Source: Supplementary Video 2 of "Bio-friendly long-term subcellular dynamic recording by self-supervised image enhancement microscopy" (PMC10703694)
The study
The authors present DeepSeMi, a self-supervised neural network that removes noise from fluorescence videos, and test it on live cells and other samples.

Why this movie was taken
To compare imaging at different laser doses. Green is mitochondria, excited at 488 nm on a confocal microscope; the label is probably TOM20-GFP and the cells probably L929 (neither stated for this movie). Five columns show different cells at 0.5, 1, 2, 4 and 8% laser power (0.5% is 14.6 µW, 1% is 23.1 µW, 2% is 45.3 µW). At the start, each image is raw above the horizontal line and denoised below it, with an intensity-time plot underneath (0-1 scale). By the end the view is enlarged, with raw in the top row and denoised in the bottom row. About 30 frames per second, played at ×10; the printed clock reads 0 s at the start and 175.89 s at the end (whether it restarts between views is unsure). Scale bars 10 µm, then 3 µm.

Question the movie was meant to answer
How do mitochondrial fluorescence and image quality behave over time at each laser power, in raw and denoised images?

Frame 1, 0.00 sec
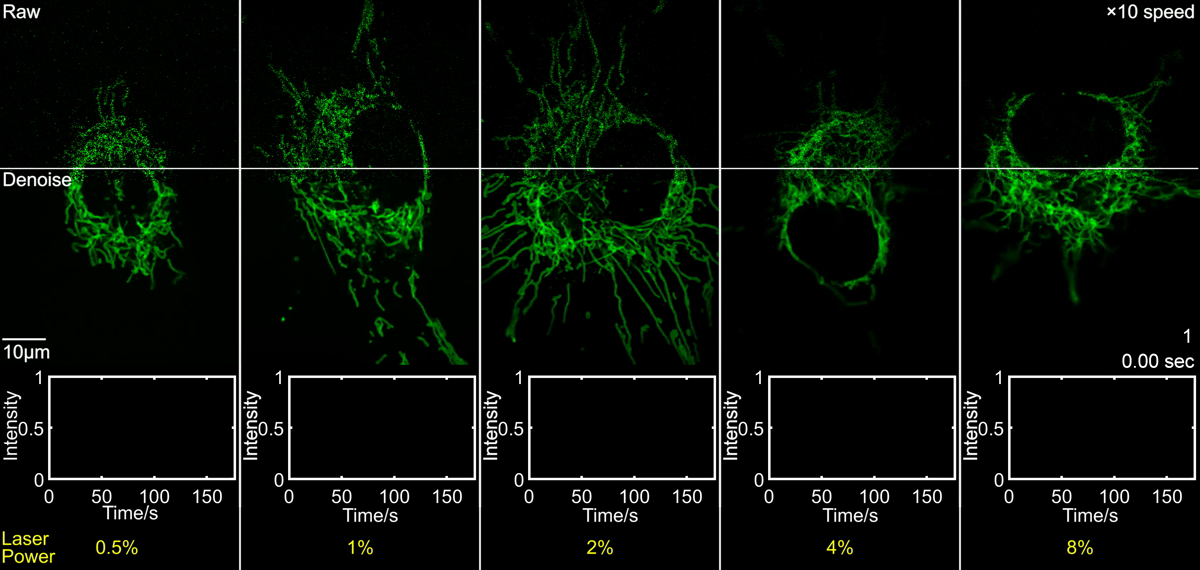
Each cell's mitochondria form a tubular network packed around the nucleus, the unlabelled oval that is plainest in the 2, 4 and 8% cells. The label is probably TOM20-GFP, which would mark the outer membrane and so report mitochondrial shape and position, not membrane potential or respiration. In mammalian cells generally, motors carry mitochondria along microtubules, while fusion (mitofusins, OPA1) and fission (DRP1) keep remodelling the network.

The experiment asks how much 488 nm light this system can take. Excitation yields signal but also bleaches the fluorophore, and it can generate reactive oxygen species that, in other work, make mitochondria fragment or swell into rounded bodies.

At time zero the intensity plots are empty and all five cells still hold mostly elongated mitochondria. The 2% cell sends long tubules radially outward, probably along microtubules. The 1% cell has short, separate rods and curved pieces beyond its perinuclear mesh, plus a bundle of tubules running into an extension. Because these are different cells with almost no exposure yet, such differences are probably baseline variation, not light damage. In the raw halves at 0.5–2%, tubules break into speckle because few photons are collected, so those gaps should not be read as fission.

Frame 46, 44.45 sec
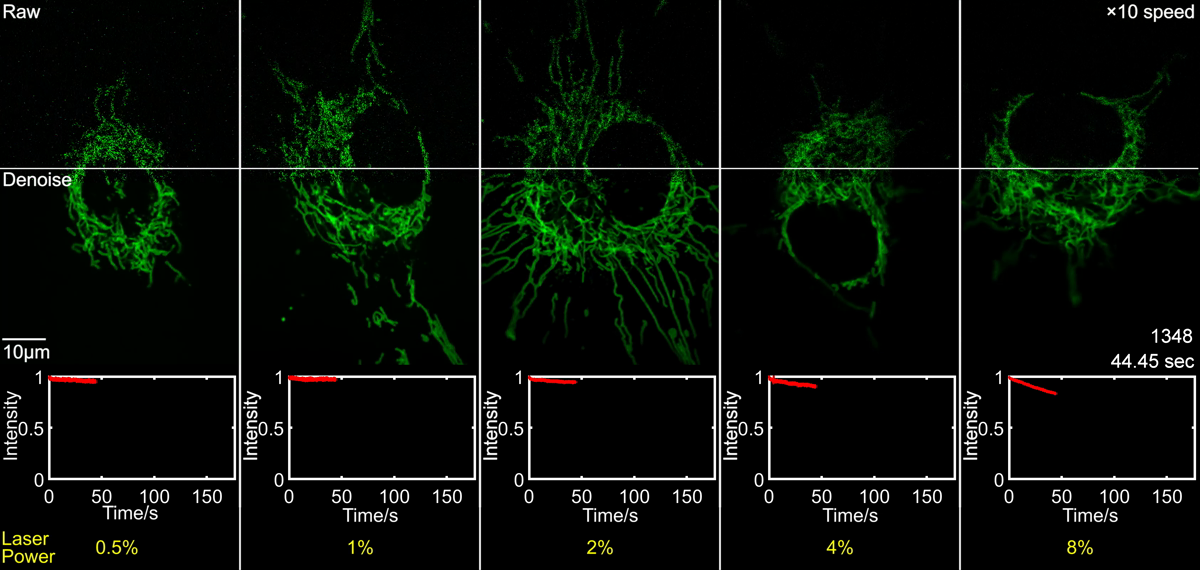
The probe is losing fluorophores at a rate set mainly by the light dose, while the mitochondria carry on moving. By 44 s the 8% cell has fallen steadily to about 0.83 of its starting signal, the 4% cell to about 0.9 and the 2% cell to about 0.95. The 0.5% and 1% cells stay within a few percent of 1, and their order does not follow dose, so mitochondria drifting through the focal plane probably matter as much as bleaching there.

More excitation cycles per second give each chromophore more chances of permanent photodestruction, and newly made probe could hardly replace it within 44 s. The dimming therefore probably reports bleaching, not mitochondrial loss.

The 8% network is dimmer but still tubular, with no widespread rounding or fragmentation. The short mitochondria in the 1% cell's periphery shift and bend, and tubules around the 4% nucleus rearrange, suggesting that motility persists. Subtler damage cannot be excluded, since this label does not report membrane potential.

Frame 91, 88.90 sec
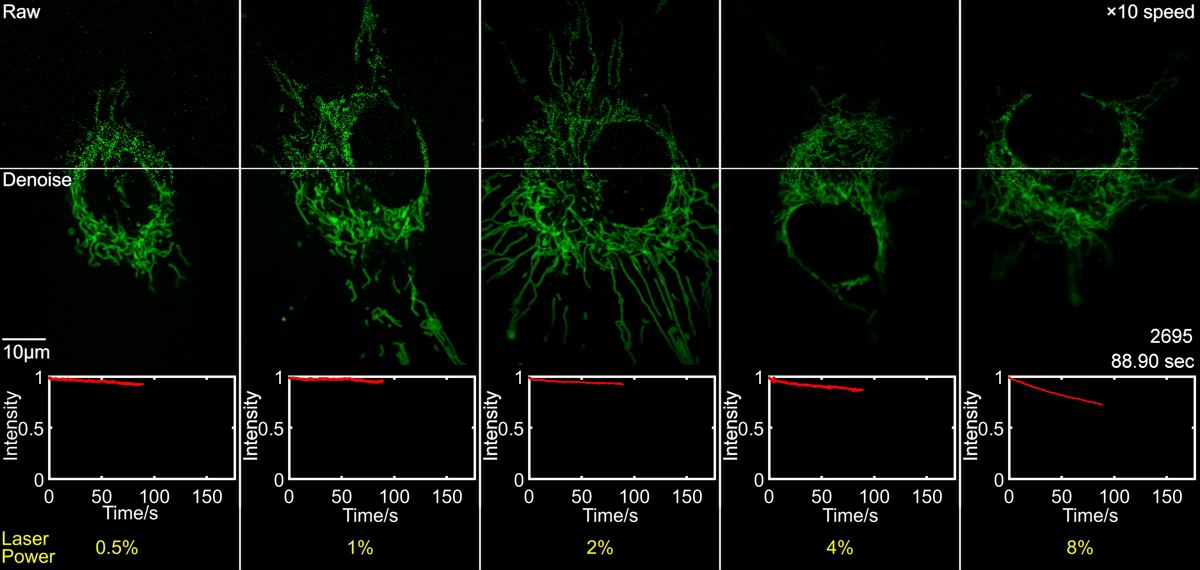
Mitochondria in the 1% cell's extension are being reeled into a coil while the probe keeps bleaching elsewhere. The near end of its long bundle throws out a small loop by 56–62 s and by 89 s has thickened into a knot of coiled tubules, while the bundle beyond it thins toward separate strands. Motors dragging the tubules back, or slack in a shortening extension, could each pile them up; the label shows the coiling, not the force. Short rods nearby shift, and one bends into a hook.

Bleaching in the 8% cell slows: its signal falls from about 0.83 to 0.73, and the fractional loss also drops, so a single exponential fits poorly. Fluorophores bleaching at different rates, or a constant background, could explain this. The 4% cell eases similarly, to about 0.87.

The 0.5% cell reaches about 0.93, level with the 2% cell despite much less light, which dose-driven bleaching alone cannot account for and which supports mitochondrial movement or focus drift as a contributor. The 8% network is dimmer but still tubular, so loss of signal is outpacing any visible structural damage there.

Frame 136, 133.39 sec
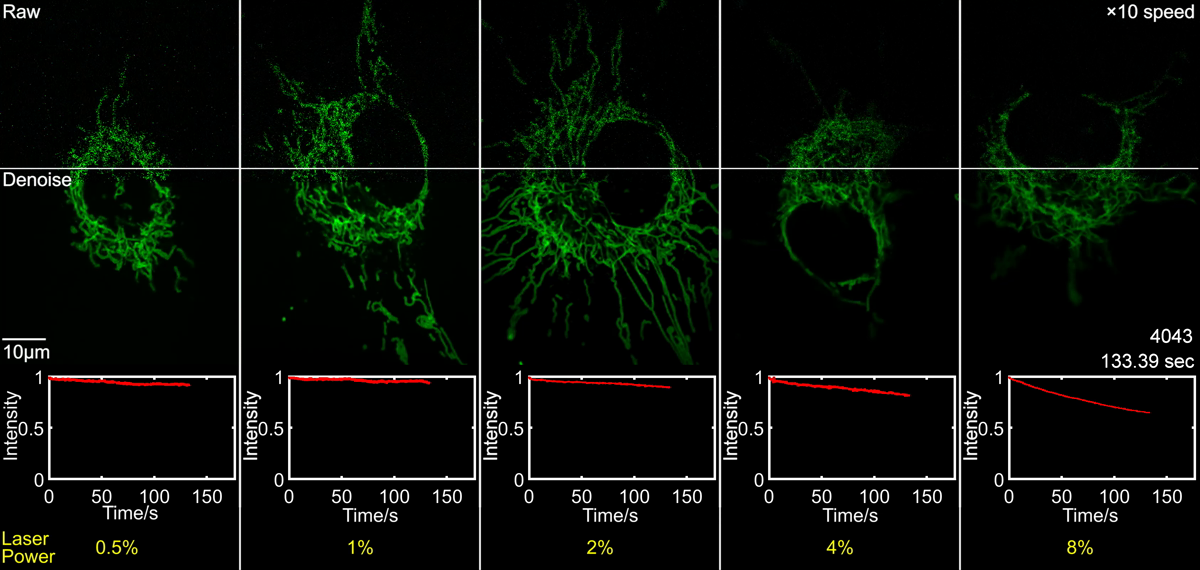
The 4% cell extends a thin mitochondrial tubule several micrometres beyond its network, until by about 122 s it lines up with a faint outlying patch of mitochondria that was there from the start. The tip had wandered near the network without reaching that far; between 89 and 122 s it advances roughly 5 µm along a straight course, probably pulled along a microtubule. Whether the two fuse cannot be told, but the unprocessed half shows the bridge too.

The 1% cell's coil tightens into a rounded body about 4 µm across by 120 s, with only a couple of thin tubules left beyond it. A visible loop inside it suggests wound tubules and not one swollen mitochondrion.

Bleaching at 8% continues, from about 0.73 to 0.65, a smaller loss than before as intact fluorophores run down. The 4% cell falls to about 0.82 and the 2% cell to about 0.90, both slightly faster than in the previous interval. The 0.5% cell levels off near 0.92 and the 1% cell stays highest at about 0.95; a plateau is hard to explain by steady bleaching alone, so mitochondria entering or leaving the focal plane probably contribute. The 8% tubules are fainter but not clearly rounded; dimming could hide mild swelling or fission.

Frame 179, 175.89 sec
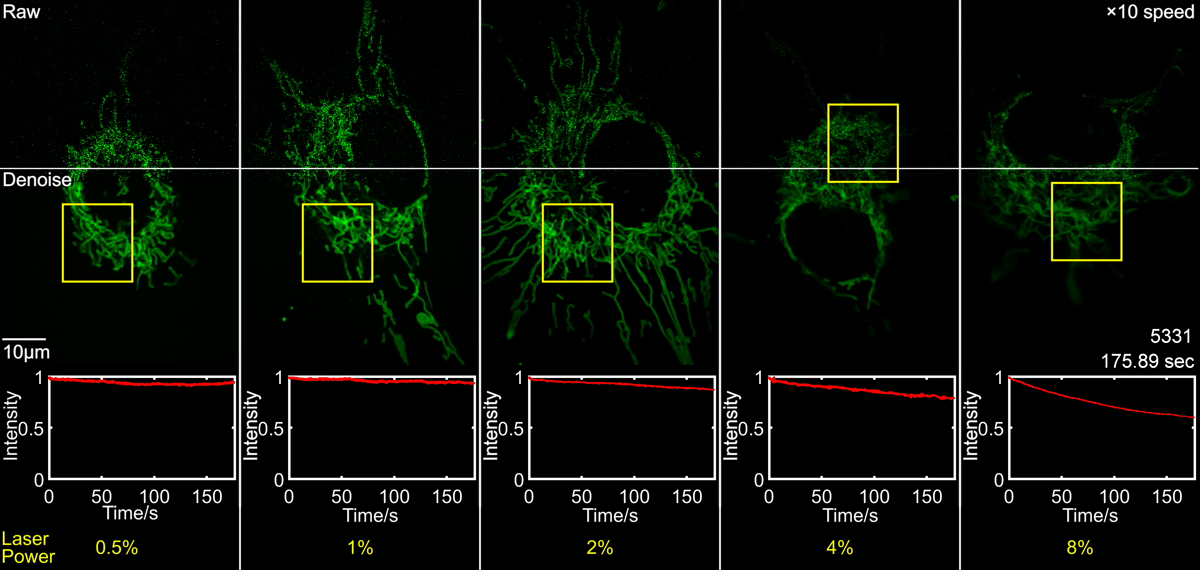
The structures built over the last minute hold, so these are lasting rearrangements and not passing shapes. The 1% cell's coil stays compact to the end, with a few thin tubules trailing from it, and the 4% cell's thin bridge to its outlying mitochondria is still in place at 169–176 s. Both arose at moderate or low dose, with no matching event at 8%, so neither points to light damage.

In the 8% cell's lateral extension, tubules that had bordered an open gap since about 50 s now enclose it as a clear loop. Ring-shaped mitochondria accompany oxidative stress in other work, yet one loop assembled from crossing tubules is not evidence of phototoxicity. The rest of that network stays tubular though faint.

Bleaching at 8% keeps slowing, from about 0.65 to 0.60. The 4% cell ends near 0.79, the 2% cell near 0.88 and the 1% cell near 0.94. The 0.5% cell instead climbs from about 0.92 to 0.95. Bleached fluorophores do not return, and new import of probe would probably be too slow, so this rise strengthens the case for mitochondria or focus shifting within the optical section.

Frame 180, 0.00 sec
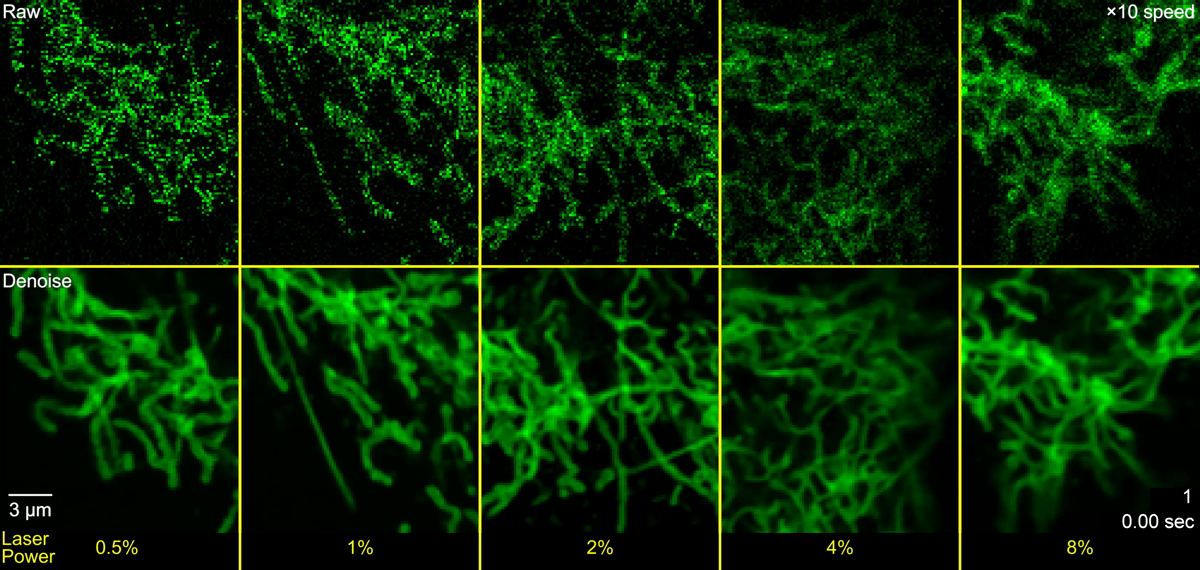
The cells have not recovered: the counter is back at frame 1, so the boxed regions are being replayed from the start, and the 8% mitochondria are bright again because this is their state before bleaching.

At this scale, tubules branch and cross in the 2, 4 and 8% cells, and the 8% tubules converge on a dense node. The 1% cell's hooked and branched pieces are already present, so curved mitochondria there are a baseline form and not a sign of accumulated light damage.

A long, straight, thin tubule runs along this cell's edge, matched by a line of speckle in the raw row. In other work, kinesin pulls such tubules out along microtubules, which is probably what keeps this one taut. It is not evident in the same box at 176 s, so it probably retracted, moved or left focus in between. At 0.5%, raw tubules are broken by sparse photons, so continuity there rests largely on denoising.

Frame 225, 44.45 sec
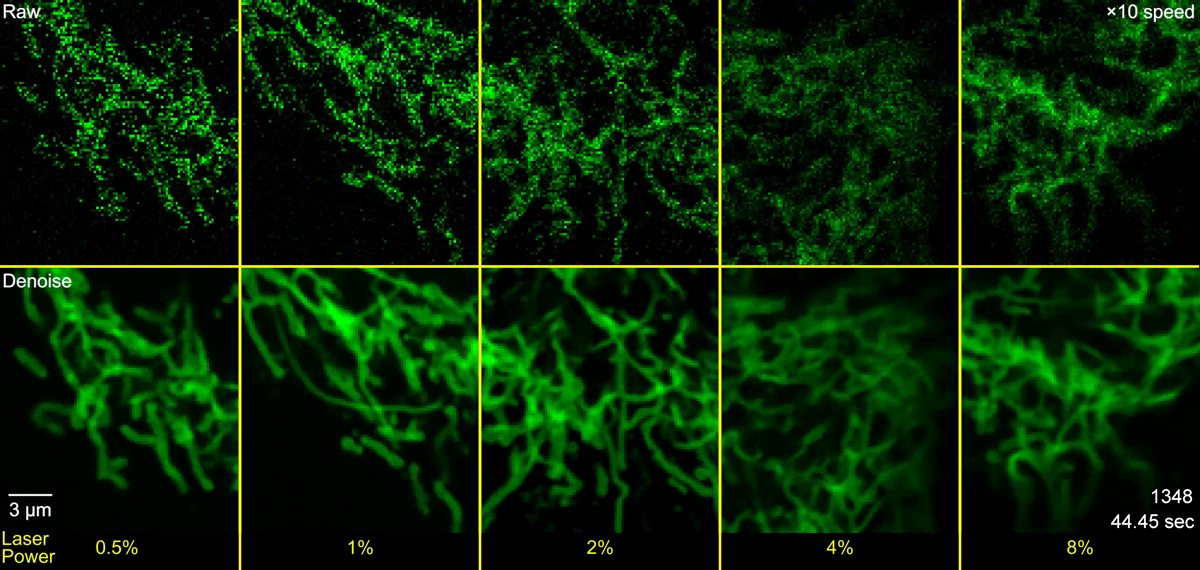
The 1% cell rebuilds its periphery by pulling a new branch out of an existing mitochondrion. Its long edge tubule is taut, goes wavy by about 8 s and straightens near 28–31 s. At about 34 s its tip hooks onto a short neighbouring mitochondrion, and at about 37 s a thin side branch sprouts part-way along it. The branch grows almost dead straight at about 1 µm/s to some 9 µm by 44 s, while the old outer limb shortens and is gone by about 43 s. The tubule was thus rerouted through a new branch, and its tip did not swing across. Dynamic tubulation looks like this in other work, where KIF5B draws thin tubules out along microtubules (PMC7478960), so kinesin pulling is probable here.

The 2% cell does the same on a smaller scale: a node sends out a process about 4 µm long between 6 and 10 s.

Below the 1% mesh, a branched piece parts into separate short rods by about 28 s, by fission or because touching mitochondria moved apart. In the 8% cell the dense node loosens and a peripheral tubule curls into an arch. Because remodelling is at least as strong at 1%, the arch alone does not indicate light damage.

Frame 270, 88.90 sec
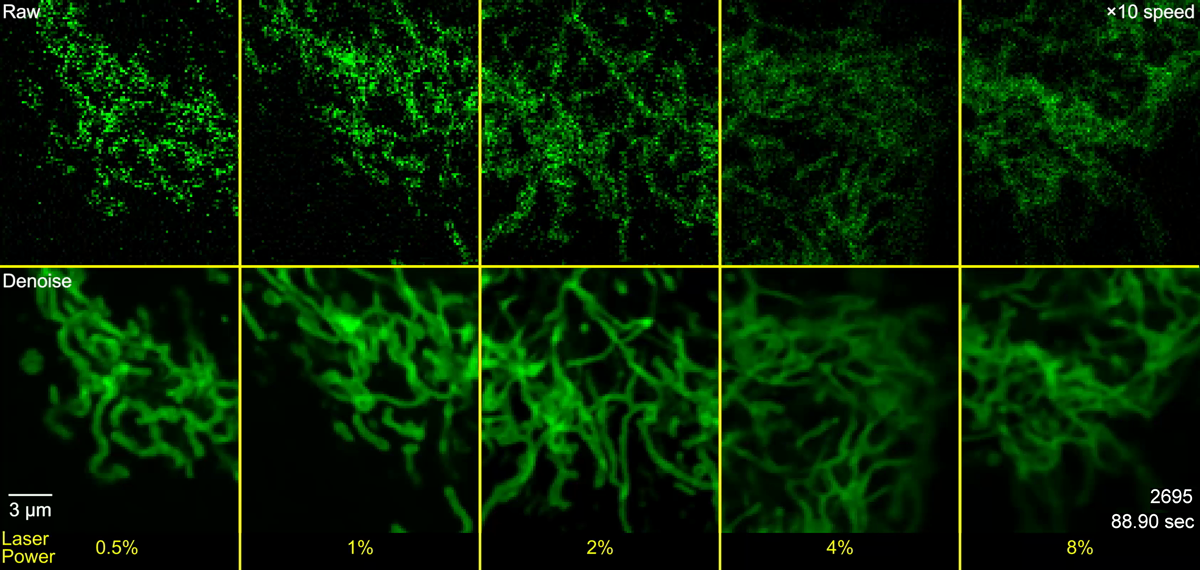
The mitochondria keep probing outward and withdrawing in the two dimmest-lit cells, so the same push and pull goes on with little light. In the 0.5% cell a thin straight process shoots about 3 µm beyond the network at 55–59 s, buckles by 62–63 s and is gone by about 70 s, probably because a motor let go. In the 1% cell, the rerouted tubule's tip meets the far side of the mesh by about 60 s, and the tubule hangs as a wide U. Its other end loses its visible tie to the network from about 75 s, and it turns wavy yet still borders the mesh at 89 s.

An isolated rod at the 0.5% cell's edge, about 3 µm long, bends into a C by 56 s and becomes a compact body about 1.9 by 1.3 µm by 73 s. Its projected area hardly changes, which fits folding or turning better than swelling, and at the lowest dose laser damage is an unlikely cause.

In the 2% cell, the process from the upper node spans the gap to the central cluster from about 50 s, and its end comes free again near 87–89 s. The 8% cell's arch disappears as its tubules rearrange, and its dimmer network remains tubular.

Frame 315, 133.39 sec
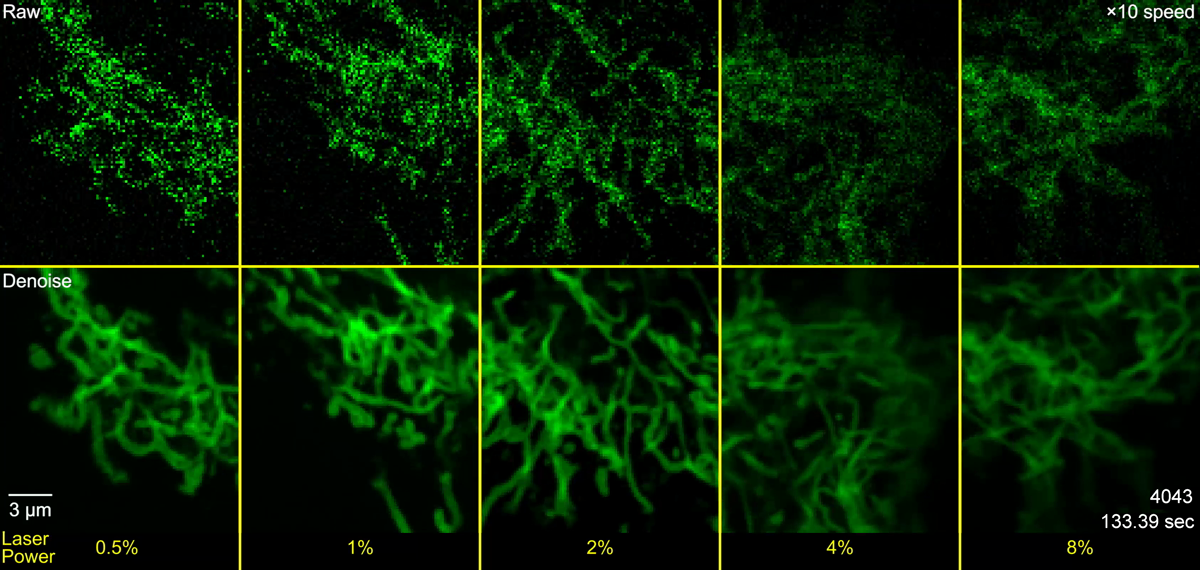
Mitochondria are carried both outward and inward in the 1% cell's periphery. A rod separates from the clump below the mesh at about 111–113 s, glides outward at nearly 1 µm/s and meets the bent end of a neighbouring tubule by about 117–119 s; the two together make the hook that persists to 133 s, by fusion or close contact. A second rod, barely inside the view at 89 s, lengthens about 3 µm toward the mesh between 128 and 131 s and becomes a straight tubule. Opposite directions within one small area fit motor transport, probably along microtubules, better than refocusing.

In the 2% cell, a piece of tubule appears to change partners. The process that had bridged to the central cluster shortens after 89 s; at about 108–109 s its stub touches a thin tubule rising from the cluster, and by 111 s it has left the upper tubule and forms an arch with the other. Fusion followed by fission would do this, though touching and parting cannot be excluded.

The 0.5% cell's round body becomes slightly oval after 119 s and shifts about 0.6 µm toward the network, with no gain in area. The 8% cell's tubules spread into a forked extension, so its dim network is still remodelling, without obvious fragmentation.

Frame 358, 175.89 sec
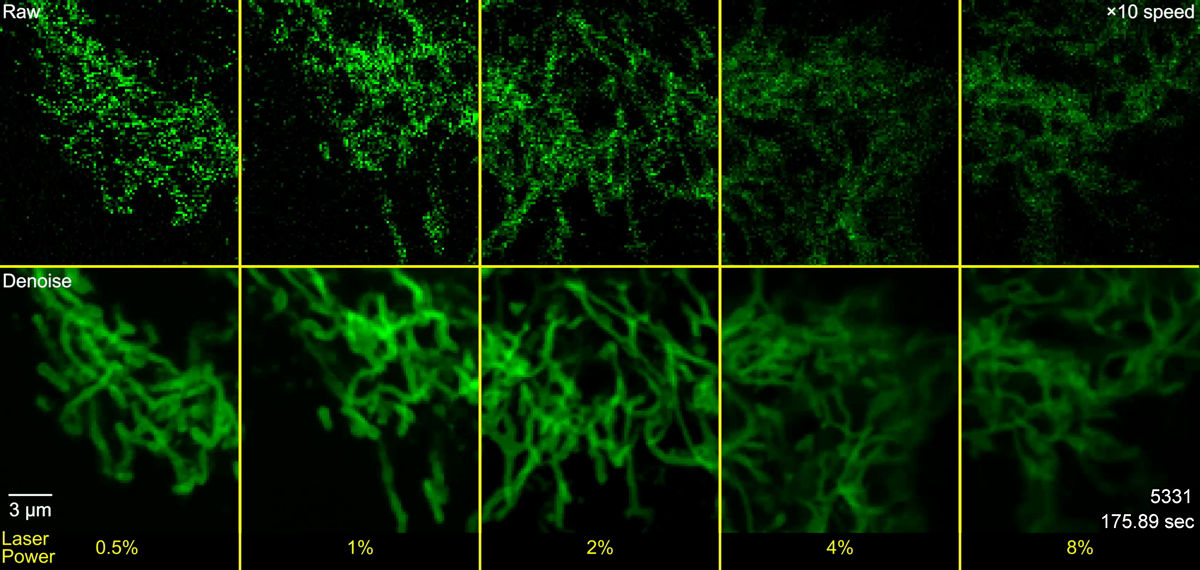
The 0.5% cell's round body opens out again, which shows that its rounding was reversible. It stays compact until about 146 s, unrolls into a C roughly 3 µm long by 149–152 s and is a rod again by about 164 s, close to its original length, in the raw row too. That fits a rod that had folded or turned end-on, and it argues against lasting swelling at this dose.

Transport and remodelling continue at every dose, so none of these networks visibly seizes up or fragments widely, even as the 8% probe bleaches. In the 1% cell, the inward-reaching tubule's tip lies close to the mesh by about 137 s and stays near it, probably held along a microtubule; whether it fuses cannot be told. The hook beside it opens into a branched shape by 142–145 s, then closes into a small loop near 169 s.

In the 2% cell, a bent tubule tip appears as a separate rod by about 155 s and a small rounded piece by 169 s, possibly by fission. The 8% cell's fork recedes as loops open in its network. With one cell per dose and no membrane-potential readout, subtler damage remains possible.

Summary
Mitochondria in these cells form tubular networks around the nucleus, probably spread along microtubules by motors and reshaped by fusion and fission. The label, probably TOM20-GFP, reports their shape and position, not their function.

Over 176 s the probe bleached fastest in the 8% cell, where normalised signal fell to about 0.83 at 44 s, 0.73 at 89 s and 0.60 at the end. Mitochondria kept moving at every dose. In the 1% cell, a long edge tubule sprouted a side branch at about 37 s that grew straight at about 1 µm/s to some 9 µm, while its old outer limb vanished by 43 s. That cell's extension coiled its bundle of tubules into a body about 4 µm across between about 56 and 120 s, and rods travelled both outward and inward after 110 s. The 0.5% cell sent out and withdrew a process at 55–70 s, and one of its rods rounded up and reopened. The 2% cell passed a piece of tubule from one partner to another at about 108–111 s. The 4% cell extended a thin bridge to outlying mitochondria by about 122 s. The 8% network dimmed while arches, forks and loops came and went, without widespread fragmentation. The enlarged view replays the same interval.

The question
The movie answers this partly. Final signals were about 0.95, 0.94, 0.88, 0.79 and 0.60 from lowest to highest power, so loss rises with dose at 2% and above. At 0.5% and 1% the order reverses for much of the recording, and the 0.5% signal rises after 133 s, so movement or focus probably contributes. The enlarged frames at 0, 89 and 176 s show raw tubules broken into speckle at 0.5–2%, more continuous but fading at 8%, and continuous after denoising at every power. Brightness between columns is not a clean dose comparison, since cells, labelling and possibly display differ. One cell per dose and no ground truth leave phototoxicity and denoising accuracy unsettled.

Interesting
First, the 1% cell's edge tubule is rerouted through a new branch: straight growth at about 1 µm/s while the old limb shrinks. Dynamic tubulation by KIF5B is the likely cause (PMC7478960), though a growing microtubule tip could also drag the branch. I am confident of the branching, which the raw images also show, and less sure of the motor. Imaging microtubules alongside, with KIF5B depleted, would test it.

Second, an isolated 3 µm rod at the 0.5% cell's edge becomes a compact body by 73 s, stays so for over a minute and reopens to a rod by about 164 s, with nearly constant projected area while it rounds. Reversible folding or turning seems likelier than swelling, with good confidence. Fast z-stacks with a matrix marker and a membrane-potential dye would distinguish these.

Third, the 1% cell's extension winds its mitochondria into a compact coil that lasts to the end. This could be motors hauling tubules inward or slack from a retracting extension; I am confident of the coiling but not of the cause. A membrane marker with labelled microtubules, and dynein inhibition, would separate them.

